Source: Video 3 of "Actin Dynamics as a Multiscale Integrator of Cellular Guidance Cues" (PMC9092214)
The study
The authors film neutrophil-like HL60 cells in a horizontal 10 V/cm electric field, on fibronectin-coated flat resin or on parallel nanoridges (1.5 µm apart, 300 nm wide), with the chemoattractant fMLP in the medium, to test how cells combine guidance cues.

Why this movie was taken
It follows actin in differentiated YFP-actin HL60 cells around a change in the field at time zero. Brightness reports YFP-actin; the purple or red tint is display colour. Spinning-disk confocal, 60× objective, one image every 2 s. Scale bar 10 µm. The clock starts at -2 min; the last frame is red and reads -5 min, so it may be a stray frame from another clip.

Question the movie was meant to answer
Does the distribution of actin, or the shape or movement of the cell, differ before and after the field change, and if so, when and where?

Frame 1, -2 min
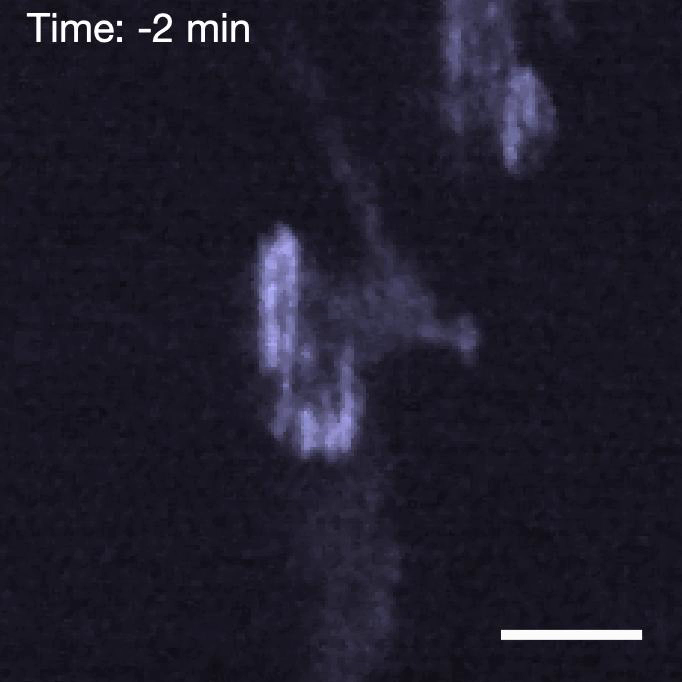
Differentiated HL60 cells crawl like neutrophils. At the front, Rac and Arp2/3 build branched actin that pushes the membrane outward, while RhoA and myosin II contract the rear. fMLP, sensed through a Gi-coupled receptor, keeps this machinery active, but if it is evenly distributed it gives no direction. Direction can then come from the electric field, which in other work biases protrusion, usually toward the cathode, or from nanoridges, which favour actin assembly along their length. The experiment asks whether changing the field relocates the actin-rich front.

Two minutes before the change, the central cell is already polarised, but with its protrusive activity split. YFP-actin is concentrated in a strip about 10 µm long on one flank and in a pronged patch at one end, both probably active protrusions. The dim body tapers away from them into a thin, knobbed process, probably the retracting rear; the fainter strand could be another trailing process or part of a neighbour.

Actin in this cell and its brighter neighbour forms parallel streaks perpendicular to the field axis, roughly 1.5 µm apart where resolvable. That favours nanoridges over flat resin; if so, the field is already on and will reverse at zero. One frame cannot show migration direction.

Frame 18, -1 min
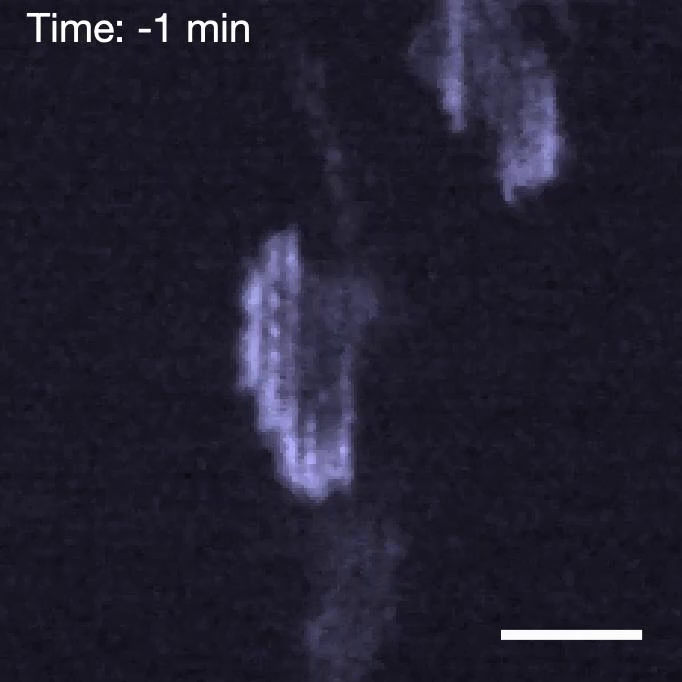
The cell joins its two protrusive areas into one front while its rear lets go, all before the field changes. YFP-actin in the flank strip and the end patch now forms a continuous curved band. The end has advanced about 3 µm along the streaks, but the flank only about 1.5 µm across them, roughly one ridge spacing.

That sideways step begins with small actin spikes reaching out from the flank. Actin then spreads lengthwise from them into a new parallel streak, as if the front bridges to the next ridge and polymerises along it. This strengthens the nanoridge reading.

Opposite the flank, the knobbed process dims first, then shortens by about 7 µm into the body. This supports it being the rear, probably losing adhesion and pulled in by myosin II. The faint strand shifts with the body, so it is probably another trailing process.

The neighbour's lobe also lengthens along its streaks. Any effect of the field change must be judged against this already moving baseline.

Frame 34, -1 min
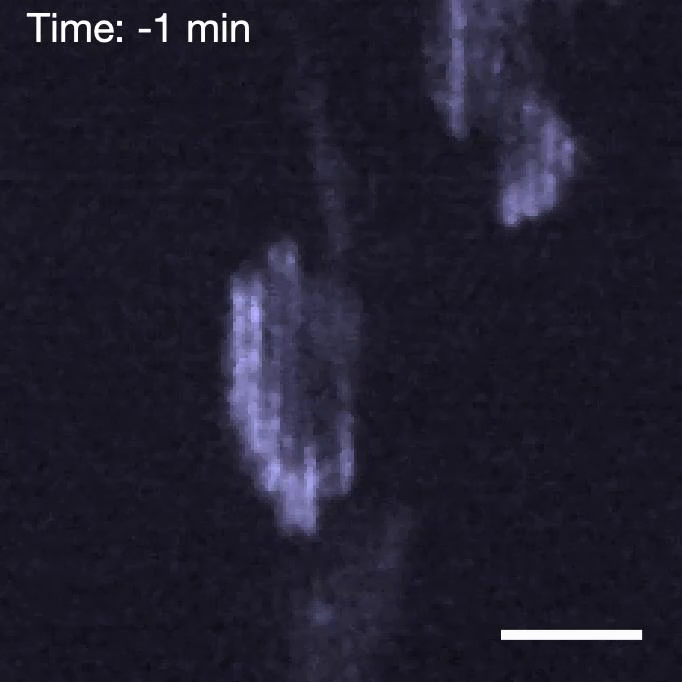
The front keeps moving to new ground by assembling actin ahead and losing it behind, rather than sliding an intact band forward. At the flank, YFP-actin fills in the stepped edge and settles into streaks roughly a micrometre farther out, while the older inner streak fades. Probably Arp2/3-driven assembly now favours the outer ridges, and cofilin-type disassembly clears those behind.

The end grows about 2.5 µm along the ridges, but only on the side next to the flank. The opposite corner stalls and thins to a single streak, so protrusion concentrates where flank and end meet. Behind, the flank's trailing tip withdraws about 1 µm and the dim body draws in, consistent with a contracting rear.

The neighbour's lobe also lengthens toward the same end, but widens sideways the opposite way, putting out small spikes. If a field is already on, it is not imposing one sideways direction on every protrusion.

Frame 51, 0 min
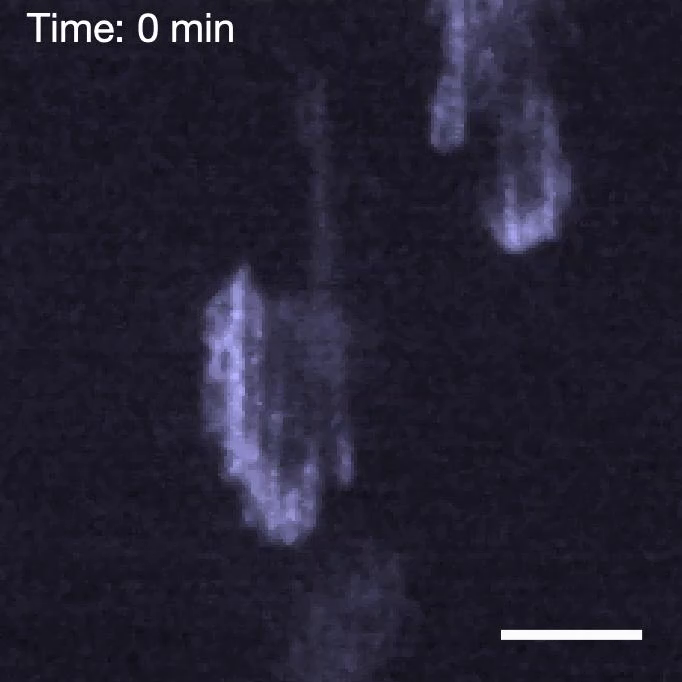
The main cell now protrudes mostly sideways, stepping from its flank toward the next ridge while growth along the ridges stalls. The end advances about 1 µm, then stops and broadens. Meanwhile the flank first extends its trailing tip rearward along the ridge. Beside that tip it puts out a faint lobe, which spreads along the flank and fills with lacy YFP-actin. The outer edge ends about 1.5 µm farther out, again about one ridge spacing, while the older streak stays bright, perhaps as the base for new Arp2/3-driven assembly.

The rear nub is absorbed into the body and the opposite corner shortens, consistent with contraction away from the new front.

The neighbour's lobe advances nearly 2 µm with actin gathered at its tip. Both its arms now bulge to the same side as the main cell's flank, so its earlier opposite widening was not sustained. A shared field bias is possible. The clock appears to round to the nearest minute, which puts its true zero about 20 s after this interval ends, so the change at zero did not start the main cell's lobe.

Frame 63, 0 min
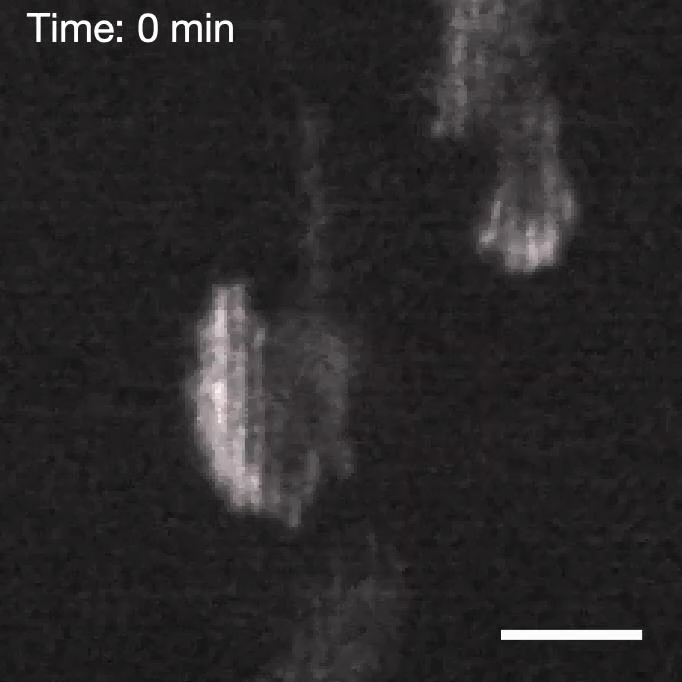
The main cell now commits its protrusion to the flank and gives up its second front at the end. YFP-actin moves from the older inner streak to the outer one laid down in the last step, and a faint bulge pushes out midway along it, carrying the edge about 1 µm farther. Meanwhile the end patch dims and withdraws about 1 µm, the opposite corner fades, and the flank's trailing tip blunts. Probably the flank is outcompeting the end for Rac activators and actin, while actomyosin contraction draws in the weaker margins.

The neighbour simplifies too: one arm dims and shortens by about 1 µm, while the other advances about 1.5 µm along the ridges and fans out to both sides, weakening the case for a shared sideways bias.

The display tint switches late in this interval, probably marking the field change. The outer streak had already brightened before that, and only seconds follow, too few to credit the end's final fading to the field.

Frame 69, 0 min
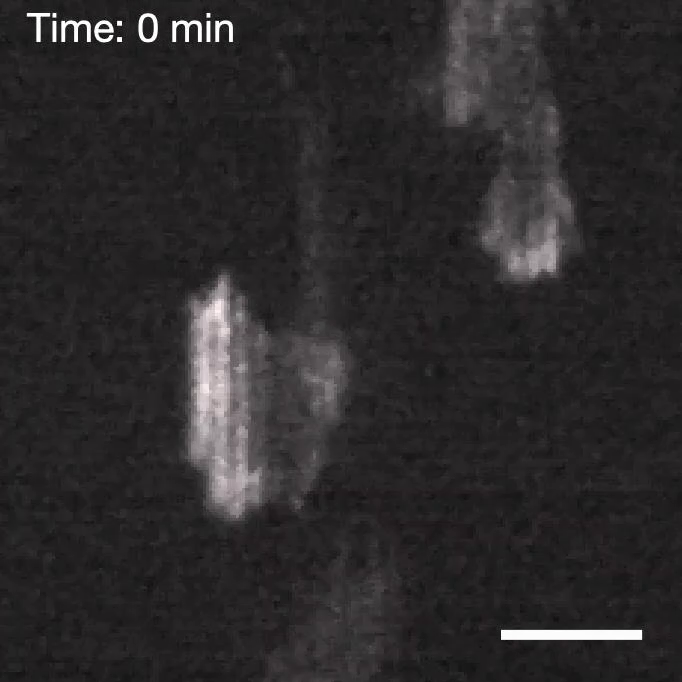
The main cell begins to gather actin on the margin opposite its front within about 6 s of the probable field change, while the same flank still leads. A diffuse YFP-actin patch appears there after at least 40 s without one, climbs within a few seconds to about half or more of the flank's brightness, and persists. The small corner nub below it retracts and the body draws in. Cortical actin gathering as myosin II contracts the rear would explain this; so would the beginning of a new front. The patch pushes nothing outward yet, and so close a match in time could still be chance.

On the flank, the bulge spreads lengthwise into a straight YFP-actin streak about 12 µm long, completing another step to a new ridge. The actin-rich front also grows by about 0.6 µm at each end along the ridges, while its outer edge gains little beyond the bulge. Probably Arp2/3-driven assembly fills along the ridge before the next sideways step.

The neighbour's leading lobe advances only about 0.5 µm, with actin narrowed to its tip, and its shorter arm withdraws further. Neither cell has reversed.

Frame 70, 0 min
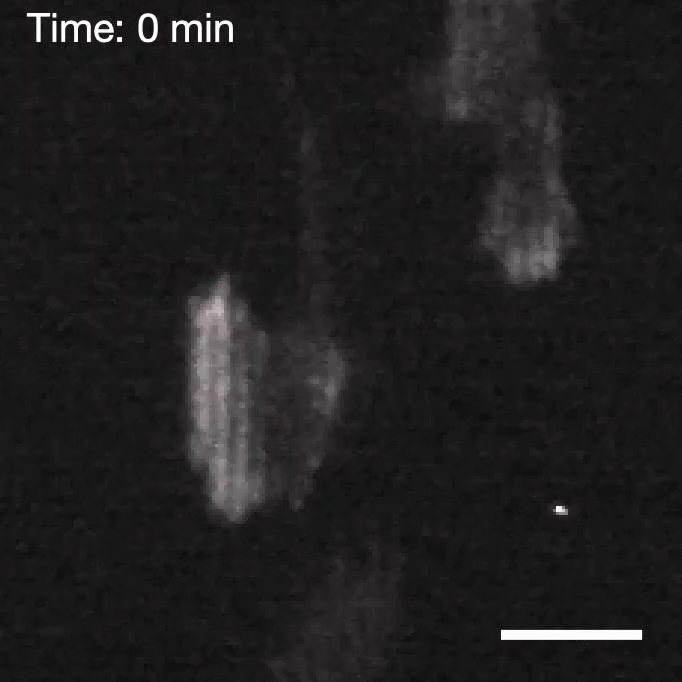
Neither cell visibly changes direction or shape in this short interval. The main cell's flank keeps its edge and its set of ridge-parallel YFP-actin streaks, and the neighbour's leading lobe holds its position and fanned outline to within a few tenths of a micrometre. The dimming is not evidence of actin loss: both cells and the empty background darken together as an isolated bright speck appears away from any cell, so the display was probably rescaled.

Within the flank, YFP-actin is now relatively strongest near its trailing tip instead of midway along, but the difference is small and may be flicker. The patch on the opposite margin remains and, relative to the flank, is no weaker than before. It still pushes nothing outward, so a contracting rear and a starting front both remain possible.

The old front therefore persists just after the probable field change. Too little time has passed to say that the cells ignore it: turning would probably require Rac and myosin activity to be redistributed first.

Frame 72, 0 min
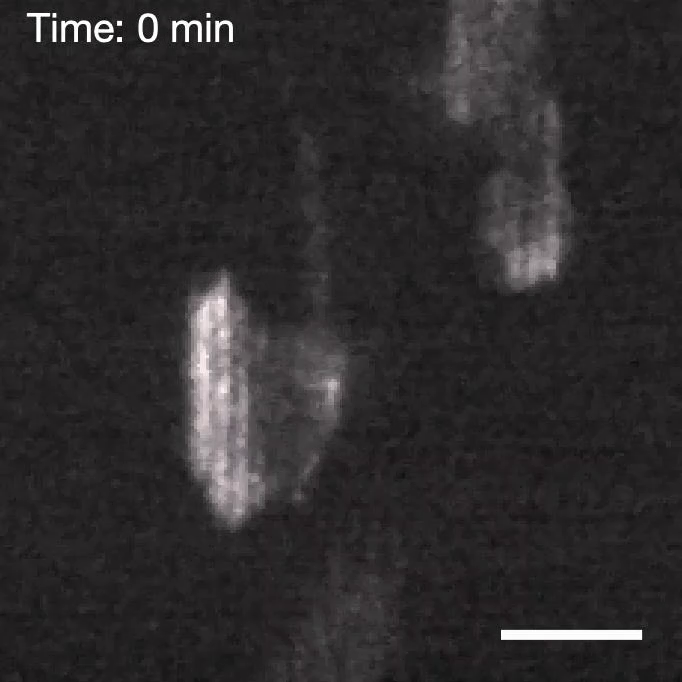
The main cell keeps its flank as the front while actin on the opposite margin concentrates. The YFP-actin streaks on the flank hold the same outer edge, with no new sideways step, and the end advances only about 0.4 µm along the ridges. Actin is again strong midway along the outer streaks, so the earlier bias toward the trailing tip was probably flicker. Overall brightness recovers in cells and background alike once the isolated speck is gone, which supports display rescaling rather than actin loss and regrowth.

At the opposite margin, the diffuse patch condenses into a compact spot that reaches roughly 85% of the flank's brightness about 22 s after the probable field change. The patch as a whole gains only slightly, so much of this is probably actin gathering to one point, with some new assembly. Below it the edge becomes a thin, straight line as the corner nub draws in by about 0.5 µm, like cortex pulled taut by myosin II. The straight edge suggests contraction, but a spot that keeps brightening could equally be the seed of a front; it has not moved the margin yet.

The neighbour's lobe moves about 0.5 µm onward, actin still at its tip. Neither cell shows a reversal yet.

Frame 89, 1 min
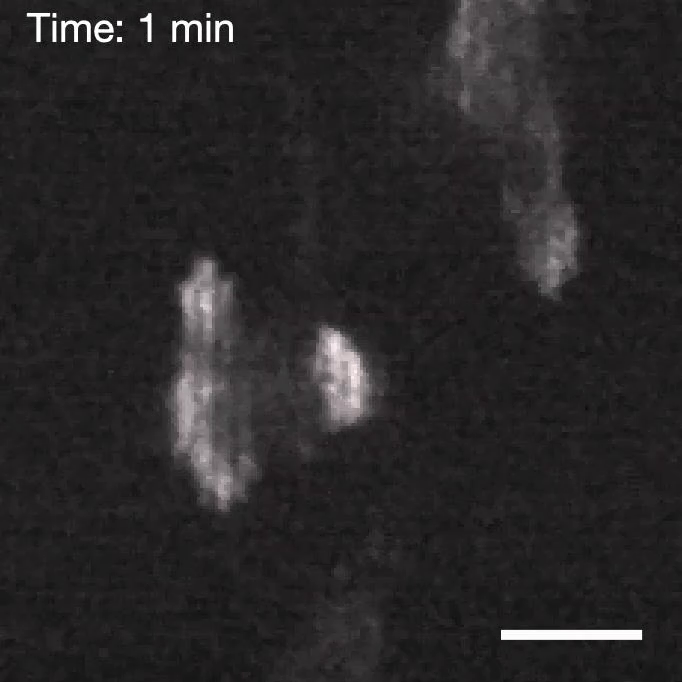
The main cell builds a second front on the margin that had been its rear, opposite the flank, so reversal begins with new actin assembly rather than a U-turn by the old front. The compact YFP-actin spot outshines the old front by about 24 s after the probable field change. It then lengthens along the ridge into a streak, bulges outward and broadens, ending about 7 µm long and 2 µm farther out. The spot was thus the seed of a front, probably through local Rac and Arp2/3 activation, although this movie does not report either.

The flank does not collapse first. It bulges another micrometre outward and its trailing tip extends slightly; then its inner streaks fade, a gap opens and the end withdraws about 1 µm. Probably the new site now competes for Rac activators and actin.

The neighbour's lobe loses its margin on the flank-facing side and shifts slightly the other way, as the new front does. Both responses, within about a minute of the probable field change, fit a field reversal, though spontaneous repolarisation remains possible.

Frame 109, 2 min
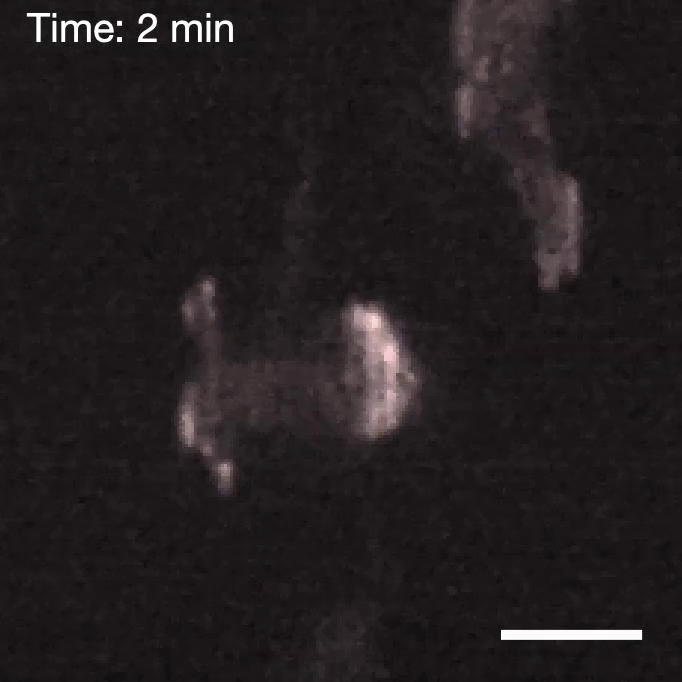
The main cell turns its second front into the dominant one and dismantles the old flank where it lies. YFP-actin in the new front lengthens along the ridges to nearly 10 µm, while its outer edge advances about 3 µm across them. Its inner streak fades as the outer one brightens, the same assemble-ahead, clear-behind pattern the old front used, and a faint central bulge begins the next step.

The old flank still creeps outward by about 0.5 µm at first, so for over a minute after the probable field change the cell protrudes in two opposite directions. The flank then loses its inner actin and breaks into small remnants, yet its outer edge ends less than 1 µm back. The dim body therefore stretches between the two sides. Probably Rac activity and actin supply now favour the new front, while lingering adhesions hold the old one until myosin II pulls it free.

The neighbour's lobe stops advancing along the ridges and gathers actin on the side matching the new front, supporting a shared field response, although its shorter arm re-extends along the ridges.

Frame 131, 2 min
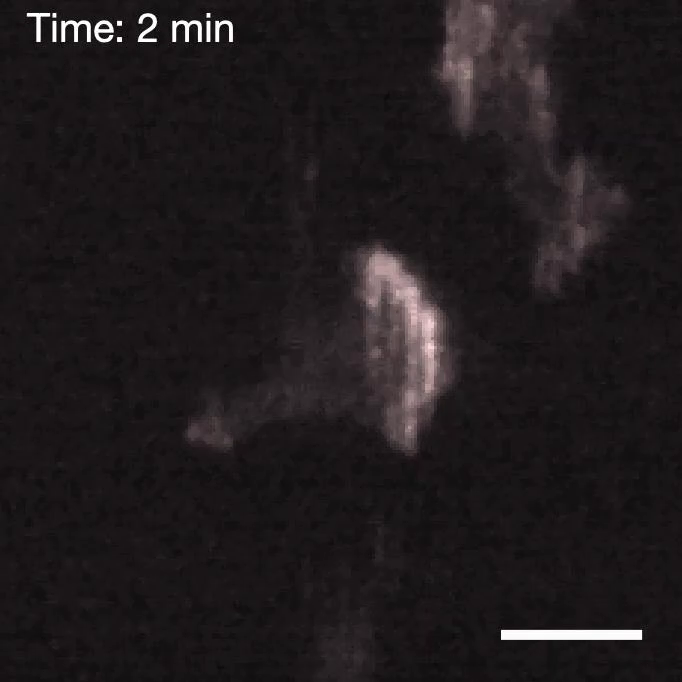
The main cell completes its switch of polarity: the new side becomes a broad front and the old flank shrinks to a tail. YFP-actin in the new front lengthens from about 10 to 15 µm along the ridges, mostly at the end nearer the neighbour, while its outer edge advances about 2 µm across them. Several parallel streaks now persist together, strongest near the outer edge, so assembly probably outpaces clearance behind.

The old flank's remnant on the side nearer the neighbour dims and disappears first, then the remaining spots draw together into one weak knob. Its outer edge moves less than 1 µm, so the old front collapses along the ridges while still anchored. The body tapers toward it, as expected if myosin II is tightening a rear that has not yet detached.

The neighbour's lobe then pushes about 3 µm sideways in the same direction, without advancing along the ridges. This strengthens the case for a shared field response, although its shorter arm widens slightly the opposite way.

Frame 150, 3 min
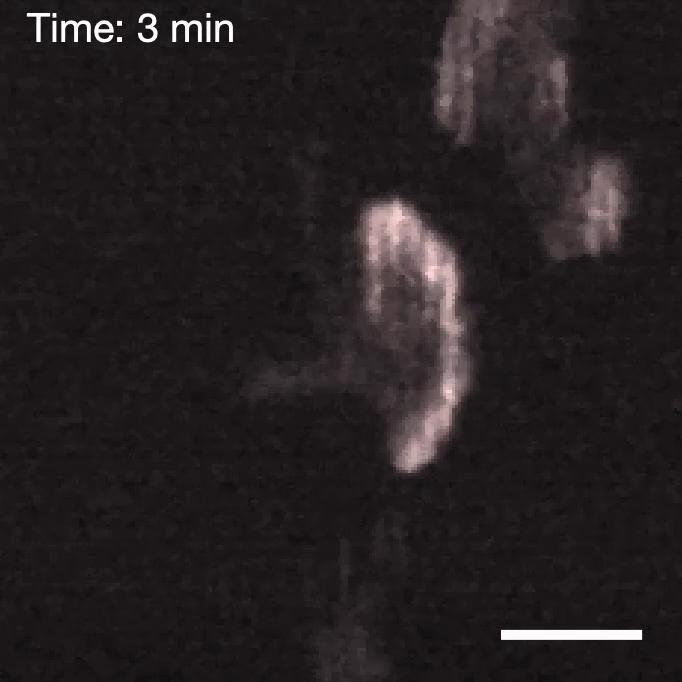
The main cell finishes repolarising: its old front, now a tail, lets go, and the new front thins into a long curved rim. The tail knob first loses its YFP-actin without moving, then its tip draws in by about 4 µm toward the body. That order suggests its actin-linked adhesions weaken before myosin II can pull it free.

The new front lengthens from about 15 to 20 µm along the ridges, mostly at the end nearer the neighbour, while its outer edge gains only about 1 to 1.5 µm, roughly one ridge spacing. The inner streaks mid-front then fade, leaving actin along the outer edge and around that faster end. Clearance, perhaps cofilin-driven, has thus caught up with the assembly that earlier outpaced it. The ridges probably favour this lengthwise spread, even as the cell keeps its new polarity across them.

The neighbour's lobe withdraws its ridge-parallel tip by about 2.4 µm and concentrates actin on the side matching the new front, without extending much farther. This further supports a shared field response.

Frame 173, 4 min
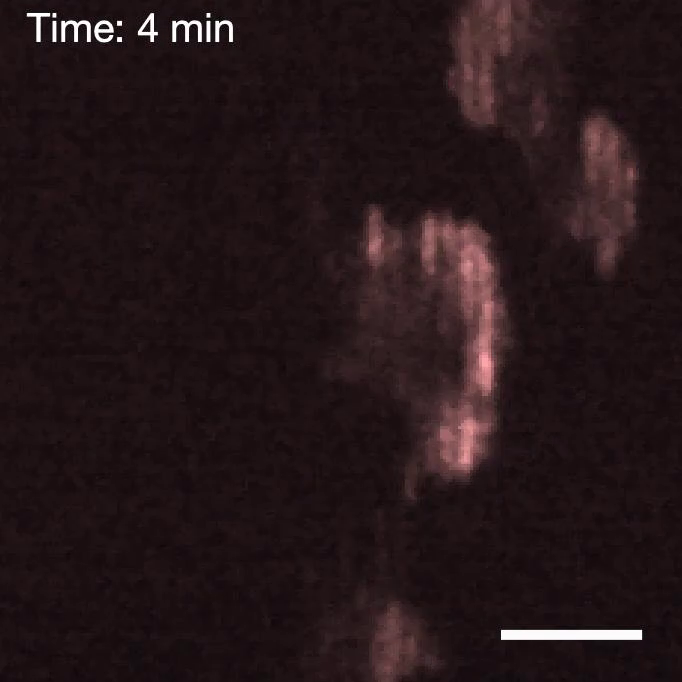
The main cell now migrates with its new polarity, its front stepping across the ridges as its tail follows. The front first extends about 2 µm along the ridge at the end away from the neighbour, while its middle thins. A new YFP-actin streak then appears just outside the thin stretch and brightens into a continuous outer band, for a net advance of about 2.5 µm. Gaps in the front are thus refilled one ridge ahead, probably by Arp2/3.

Actin on ridges left behind is cleared: the end nearer the neighbour splits, its rearward cluster shrinking to one streak, and the opposite tip fades to a faint remnant. The tail draws in by roughly 5 µm, so the rear now keeps pace, as expected if myosin II contracts a freed tail.

The neighbour's lobe mainly spreads along the ridges, from about 7 to 11 µm, gaining less than 1 µm sideways. A dim third cell also builds an actin patch on the side matching the new front, strengthening the case for a shared field response.

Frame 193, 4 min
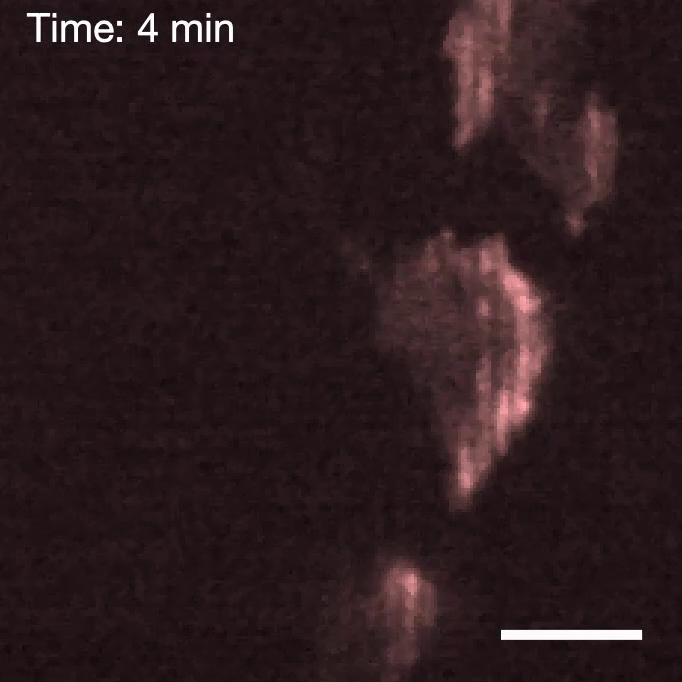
The main cell is now a steadily moving crescent, its front and rear both shifting across the ridges in the new direction. A faint bulge first appears mid-front, then fills with YFP-actin, and the outer edge ends about 3 µm farther out, roughly two ridge spacings. The middle leads while the ends lag, as if protrusion is strongest there, although actin growth along a ridge also extends the end away from the neighbour by about 2 µm.

Rearward streaks at the end nearer the neighbour fade where they stand rather than being carried forward, and that margin then withdraws about 2 µm. The dim body draws in by about 3 µm, leaving a faint strand, probably a retraction fibre. Disassembly and myosin II contraction thus appear matched to assembly ahead.

The neighbour now weakens the case for a shared response: its matching lobe narrows and retreats about 1.5 µm sideways while its other arm extends about 2 µm along the ridges. The third cell's patch brightens and lengthens along the ridges, without further sideways gain.

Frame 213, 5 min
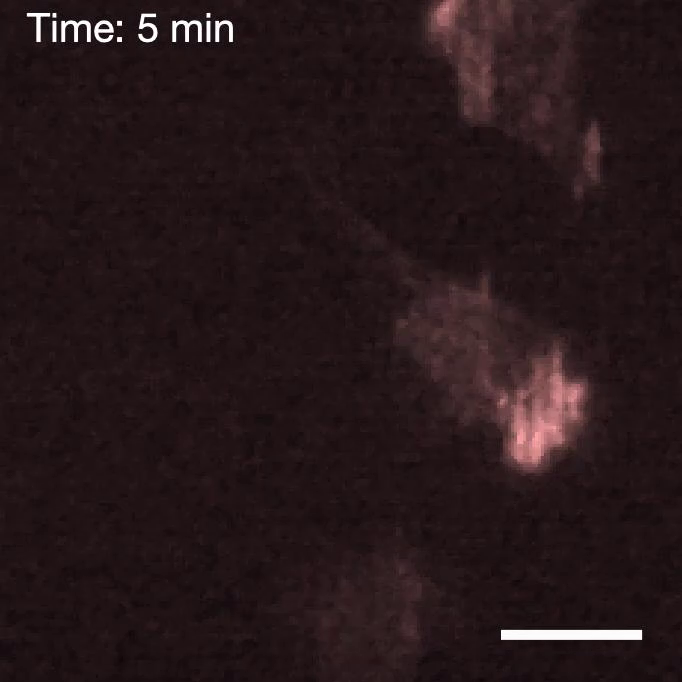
The main cell narrows its broad crescent into one compact front and begins to turn partly along the ridges. YFP-actin fades first from the end nearer the neighbour and from the opposite rearward tip, which thins to a spike and vanishes. The front shrinks from about 19 to 9 µm along the ridges, as closely packed bright streaks. A mid-front bulge fills in, carrying the outer edge about 2.5 µm across the ridges, while the front's far end grows about 2 µm along them. Protrusion is now diagonal, perhaps a compromise between field and ridge guidance, with Rac activity and actin probably concentrated in the winning site.

The dim body elongates behind it, trailing a retraction fibre of roughly 10 µm, consistent with myosin II tightening sides that have lost their protrusions.

The other cells further weaken the case for a lasting shared response: the neighbour's matching lobe shrinks as actin gathers at its opposite margin, and the third cell's patch nearly fades, although a focus change could contribute there.

